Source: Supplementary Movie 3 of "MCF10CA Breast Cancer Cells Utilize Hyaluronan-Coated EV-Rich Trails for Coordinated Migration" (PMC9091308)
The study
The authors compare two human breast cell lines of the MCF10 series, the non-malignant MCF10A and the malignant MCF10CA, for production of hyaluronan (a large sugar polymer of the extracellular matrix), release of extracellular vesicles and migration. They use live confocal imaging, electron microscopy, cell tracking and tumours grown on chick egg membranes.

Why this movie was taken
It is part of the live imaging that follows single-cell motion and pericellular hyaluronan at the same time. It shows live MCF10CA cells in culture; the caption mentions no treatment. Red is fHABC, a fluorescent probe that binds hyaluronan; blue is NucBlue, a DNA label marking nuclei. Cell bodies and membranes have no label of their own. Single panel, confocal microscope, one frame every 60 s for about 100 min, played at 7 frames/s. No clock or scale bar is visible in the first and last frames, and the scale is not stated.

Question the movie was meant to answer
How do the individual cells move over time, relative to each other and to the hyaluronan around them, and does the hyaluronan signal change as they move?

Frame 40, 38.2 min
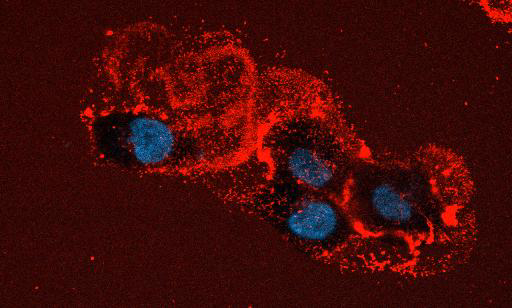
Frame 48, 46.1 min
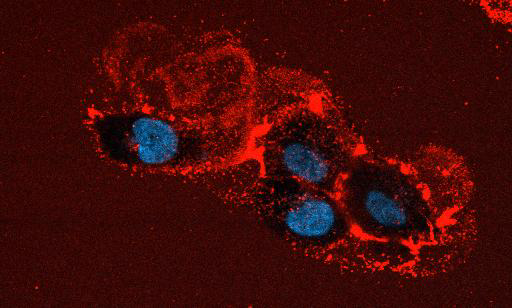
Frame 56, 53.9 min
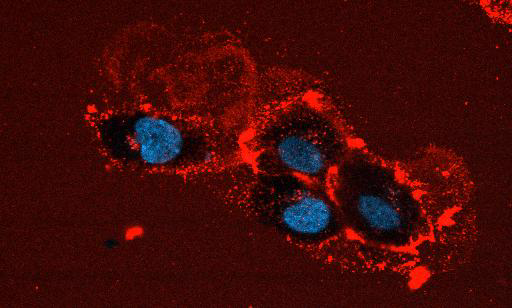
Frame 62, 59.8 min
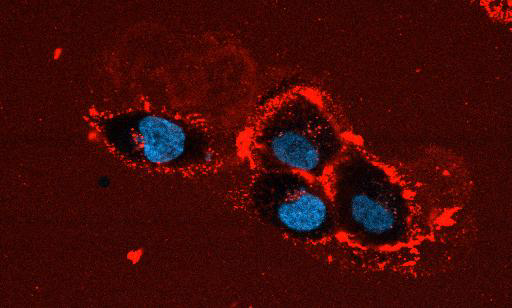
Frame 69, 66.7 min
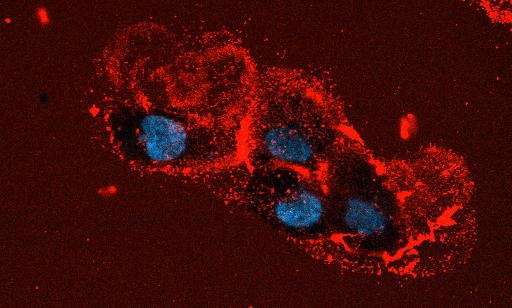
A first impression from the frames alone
The withdrawing third cell leaves a speckled hyaluronan sheet on ground its probe-excluding body occupied at the start. Seen: in the low-plane frames near 38, 67-94 and 100 min a speckled, nucleus-free sheet with a fixed convex margin lies where the dark outer part of the third cell was at 0 min, and more of it is exposed as the body leaves. Inference: the cell deposits hyaluronan, hyaluronan-bearing vesicles or coated retraction fibres under or behind itself. This would link migration, vesicle release and matrix deposition. A thin unlabelled lamella remains possible.

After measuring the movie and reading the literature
Departing cancer cell leaves hyaluronan footprint, already published
As one breast cancer cell pulls away, the ground it covered at the start becomes a stationary, speckled patch of hyaluronan, which is the trail the authors themselves mark with an arrowhead in their Figure 5B.

Three tests that the causal claim needs, a membrane label, hyaluronidase in this field and a view of the ground before the cell arrived, cannot be run on this movie. What can be tested is whether vacated ground truly gains a stationary hyaluronan signal. It does.

At the start the third cell is a dark, probe-excluding body. As its nucleus moves about 71 pixels, the ground it covered becomes a bright, speckled, nucleus-free sheet. The movie has focus jumps at frames 39/40 and 68/69, so I compared frames in which an old, fixed sheet had similar brightness. At matched focus, red over this one footprint rises from 0.60 of background at frame 1 to 1.11 at frame 40, 1.86 at frame 71 and 2.39 at frame 94, while the same mask on bare ground stays at 1.0. Focus explains the suddenness, not the sheet.

The speckles stay put (r 0.74-0.81, bare ground at most 0.15), although the box includes some older speckle, and the upper margin follows the starting outline. Part of the speckled ground, at lower right, was outside the body already at frame 1.

The other three cells behave alike but less cleanly: their vacated patches end at 1.54, 1.77 and 1.37 of background, the last being small and declining. In the second hyaluronan movie, 2 of 2 cells leave ground that ends at 1.75 and 2.29, against about 1.0 for controls. The remaining two movies show only nuclei and tracks.

That the cell left hyaluronan and vesicles is an inference here. It rests on the paper: trails with CD9- and membrane-positive vesicles, electron microscopy of matrix and vesicles on the plate, and loss of trail signal after hyaluronidase. A thin membrane sheet is unlikely but not excluded; retraction fibres are quite possible.

It is not new. Figure 5B left prints this movie with an arrowhead on this cell and its legend says it shows the trail a moving cell leaves behind. Stationary CD63 exosome deposits under and behind moving cells were published earlier.

One refinement stays open. The faint pattern under the body resembles the later exposed pattern (r 0.36, shifted controls at most 0.14), but bare-ground controls reached 0.62 and some frame pairs failed. I cannot say whether the material lay there beforehand. The finding is real, and it is the paper's own headline result.

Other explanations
1. Focus artefact only. Against: growth 0.60 -> 2.39 at matched plane with flat bare control, and growth in Video_4 against a falling brightness index. For: it does explain the sudden changes at frames 40 and 69. About 2% as the whole explanation.
2. Continuous thin unlabelled lamella bearing hyaluronan. For: no membrane marker here; Fig. 3 F-H shows broad fans of protrusions. Against: the speckle pattern does not follow the body and electron micrographs of similar trails show vesicles on bare plate. About 7-10%. Retraction fibres within the sheet remain quite possible.
3. Older hyaluronan, laid earlier by this or another cell and only unmasked. For: neighbouring sheets exist at frame 1; weak pattern match under the body. Against: upper margin matches this cell's outline. About 20% for a substantial part; compatible with the main reading.
4. Probe sticking to plate or non-hyaluronan residue. Against: never-covered ground stays at background; hyaluronidase removes trail signal in Fig. 6E. About 3%.
5. Slow probe binding after uncovering. Signal rises 1.0 -> 2.0 over about 6 min, but edge movement and blur give the same curve. Cannot tell.
Likelihoods overlap and need not sum to one.

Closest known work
PMC9091308 (opened): same movie, same cell, same claim. Left as new: only a matched-focus measurement.
PMC7190671 (opened, passages): HT1080 cells leave CD63 exosome trails; deposits laid at the cell front, 85% immotile as the cell passes over, rearranged by retraction fibres at the rear. Same: stationary adhesive deposits under and behind a moving cell, pathfinding. Differs: exosome marker rather than hyaluronan, other cells.
PMC6468717 (opened, passages): hyaluronan-coated vesicles on the substratum around CD44-positive gastric carcinoma cells. Differs: no footprint of a withdrawing cell in the passages read.
PMC11473597 (search abstract only): migrasomes on retraction fibres; general parallel.

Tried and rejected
Pixel lag after uncovering: confounded by edge movement and blur. Covered-to-exposed correlation: frame 1->40 (0.13), 69->81 (0.05) and 81->93 (0.12) fell inside the shifted null; 1->88, 40->69, 40->88 and 69->88 exceeded it. Bare controls of 0.06-0.62 keep this from being decisive. First Video_4 mask included border patches; replaced by cell-only masks. Drift and repeated frames excluded. Literature searches found no closer hyaluronan footprint.

